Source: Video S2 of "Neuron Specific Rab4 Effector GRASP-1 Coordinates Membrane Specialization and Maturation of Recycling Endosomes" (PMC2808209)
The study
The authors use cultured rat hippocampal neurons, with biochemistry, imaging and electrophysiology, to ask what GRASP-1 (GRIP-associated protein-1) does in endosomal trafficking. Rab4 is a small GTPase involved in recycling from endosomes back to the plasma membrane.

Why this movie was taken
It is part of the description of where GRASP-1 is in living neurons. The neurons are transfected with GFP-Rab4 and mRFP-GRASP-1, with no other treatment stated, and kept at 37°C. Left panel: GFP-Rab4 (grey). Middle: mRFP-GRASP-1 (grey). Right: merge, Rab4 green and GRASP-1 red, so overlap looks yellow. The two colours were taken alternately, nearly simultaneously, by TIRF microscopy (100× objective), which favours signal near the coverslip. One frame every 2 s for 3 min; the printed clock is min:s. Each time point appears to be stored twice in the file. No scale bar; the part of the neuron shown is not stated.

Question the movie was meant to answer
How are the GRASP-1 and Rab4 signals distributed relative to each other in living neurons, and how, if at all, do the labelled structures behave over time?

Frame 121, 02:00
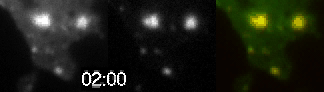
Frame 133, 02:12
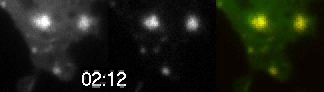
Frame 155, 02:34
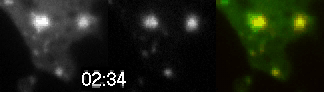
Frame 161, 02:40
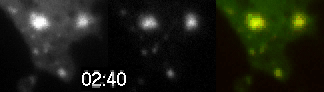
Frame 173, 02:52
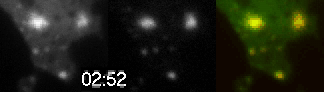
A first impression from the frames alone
GRASP-1 concentrates at one corner of the cluster before a double-labelled strand and separate spot appear there. Seen: at 02:18-02:28 GRASP-1 is unevenly spread in this cluster, with its strongest patch on the inner side. A faint bump already lies outside the same corner by about 02:18-02:24. It becomes a strand by 02:34, and a separate spot with both proteins lies there by 02:38. A smaller GRASP-1 foot sat near this corner at about 01:48. The notes date the strand to 02:32 and do not mention the preceding patch. Known: sorting endosomes export cargo through tubules from defined membrane domains. Inference: GRASP-1 may gather at an exit site before the tubule forms, or the patch may simply be a vesicle that then slides off. Confidence is low to moderate because this is one event and the bump is close to background.

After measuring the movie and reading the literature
Small endosome leaves cluster; no advance marker shown
In one event in one neuron, a small bump carrying both proteins lay at the corner of a large endosome cluster for about 50 seconds before a strand and separate spot appeared there, and the bright GRASP-1 patch became sustained only after the bump was present, so it is not shown to mark the exit site in advance.

What cannot be done comes first: this is one event in one cluster of one neuron, with no independent Rab4 movie, so prediction of exit sites is untestable here. Video S1 is the same recording.

The pieces the first reader saw exist. With duplicate frames removed, red is nearly unsaturated. GRASP-1 was skewed to the lower right, the sector reaching 1.13-1.22 of the core mean at 02:16-02:30. A bump lay at that corner, a strand ran out at 02:32-02:34, and a spot separated by 02:36 and stayed to the end. Its green partner is faint but positive in 13 of 13 time points.

The suggested order is not supported. The bump, in both channels, was present about 50 s before the strand. Its fitted onset was 90-112 s in 9 of 10 settings, against 114-136 s for the skew in 8 of 8. Two results limit this. A milder rightward skew was already present from about 01:20, and after slow trends were removed neither signal led. I therefore claim only that the patch is not shown to come first, not that the bump causes or leads it. At 02:06-02:12 another vesicle was briefly linked to the same corner. Skew is also ordinary: the cluster was equally skewed to the lower left in the first minute, and the second cluster was skewed too. Core brightness in the lower half did not predict later halo better than shifted data; over all angles the association exceeded shifted data at several lags in both directions, so it gives no direction.

The best reading is a small endosome or short tubule lying at the corner and then leaving. Both departures traced from this cluster (2 of 2) began from a structure already beside it. Whether it docked or slowly grew from the cluster is untested: I looked for an arrival and found none that could be followed, and TIRF cannot resolve contact from continuity.

The paper already reports GRASP-1 on mobile Rab4 vesicles and tubules that dock and fuse with larger domains, and GRASP-1 sub-domains on Rab4 endosomes; Fig 3H appears to show the other departure. Figures 2, 4, 9, 11 and 12 add no timing of this kind. Docking and departure are known for Rab5 and Rab11 vesicles, and vesicles emanate from Rab4A vacuoles.

A weak pattern remains: the bright pole faced the attached structure and swung away near departure in 2 of 2 cases, but about three comparable swings had no departure I identified. It is a reason to count more endosomes, nothing more.

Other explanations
1. GRASP-1 gathers at an exit site before a tubule forms. For: same side, and the patch is there before the 02:34 strand; mild rightward skew at 01:20-01:38 is at or before the bump. Against: sustained skew follows the bump in most settings; core-leading correlation in the lower half is no better than time-shifted nulls (fractions 0.15-0.30); few independent episodes (autocorrelation 0.37 at 20 s). 0.13.
2. Slow outgrowth of a tubule from the cluster without a marking patch. For: bump continuous with the rim, strand stage, no arrival seen. Against: nothing decisive; resolution cannot separate it from docking. 0.25.
3. The patch is itself a vesicle that slides off. For: skew drops 1.13 to 0.96 at 02:36-02:38, just after separation. Against: spot carries about 250 counts while the sector holds 5000-7000 and fluctuates by about 1000, and the centroid moved about 1.3 px in that step, so it cannot be settled. 0.08.
4. Glare, bleaching, drift, compression. May couple core and halo at zero lag; does not explain a moving discrete spot. 0.04.

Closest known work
Nearest: PMC2808209 (opened): same recording and kind of event; what is left is only this undescribed event and its timing.
PMC9359993 (opened, passages): Rab5 and Rab11 vesicles kiss-and-run on SNX1 sorting endosomes, sometimes Rab11 tubules pinch off; HeLa and C. elegans, no GRASP-1.
PMC6151265 (opened, passages): GFP-Rab4A vacuolar rings with emanating syntaxin-13 vesicles in melanocytes; no GRASP-1 or patch timing.
PMC5412567 (opened, passages): live SNX1 tubule emergence and fission; spastin/IST1 often near tubule bases.
PMC4786876 (search result only): FAM21 localises SNX27 to an endosomal subdomain.

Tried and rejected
Against my reading: detrended lag gives no lead either way; mild skew precedes the bump; one of ten bump settings steps up at 124 s, after the 114-s skew step; no arrival found. In the polar map the all-angle analysis did exceed its null at core-leading lags (4-8 s raw, 4-16 s detrended) as well as at zero and halo-leading lags, so it has no direction; only the lower half was non-significant for core-leading lags.
Counts for nothing: an automatic rim-event detector found 4 events whose sectors ranked 5, 8, 10 and 11 of 12 in brightness beforehand, but it missed the 02:32 strand itself, so it failed its positive control.
Inconclusive: matching patch loss to spot gain. First spot tracker jumped onto the cluster, replaced by a constrained one. Protein ratio in the cluster impossible, green saturated. Second cluster also skewed (1.05-1.20); its strands were not scored.

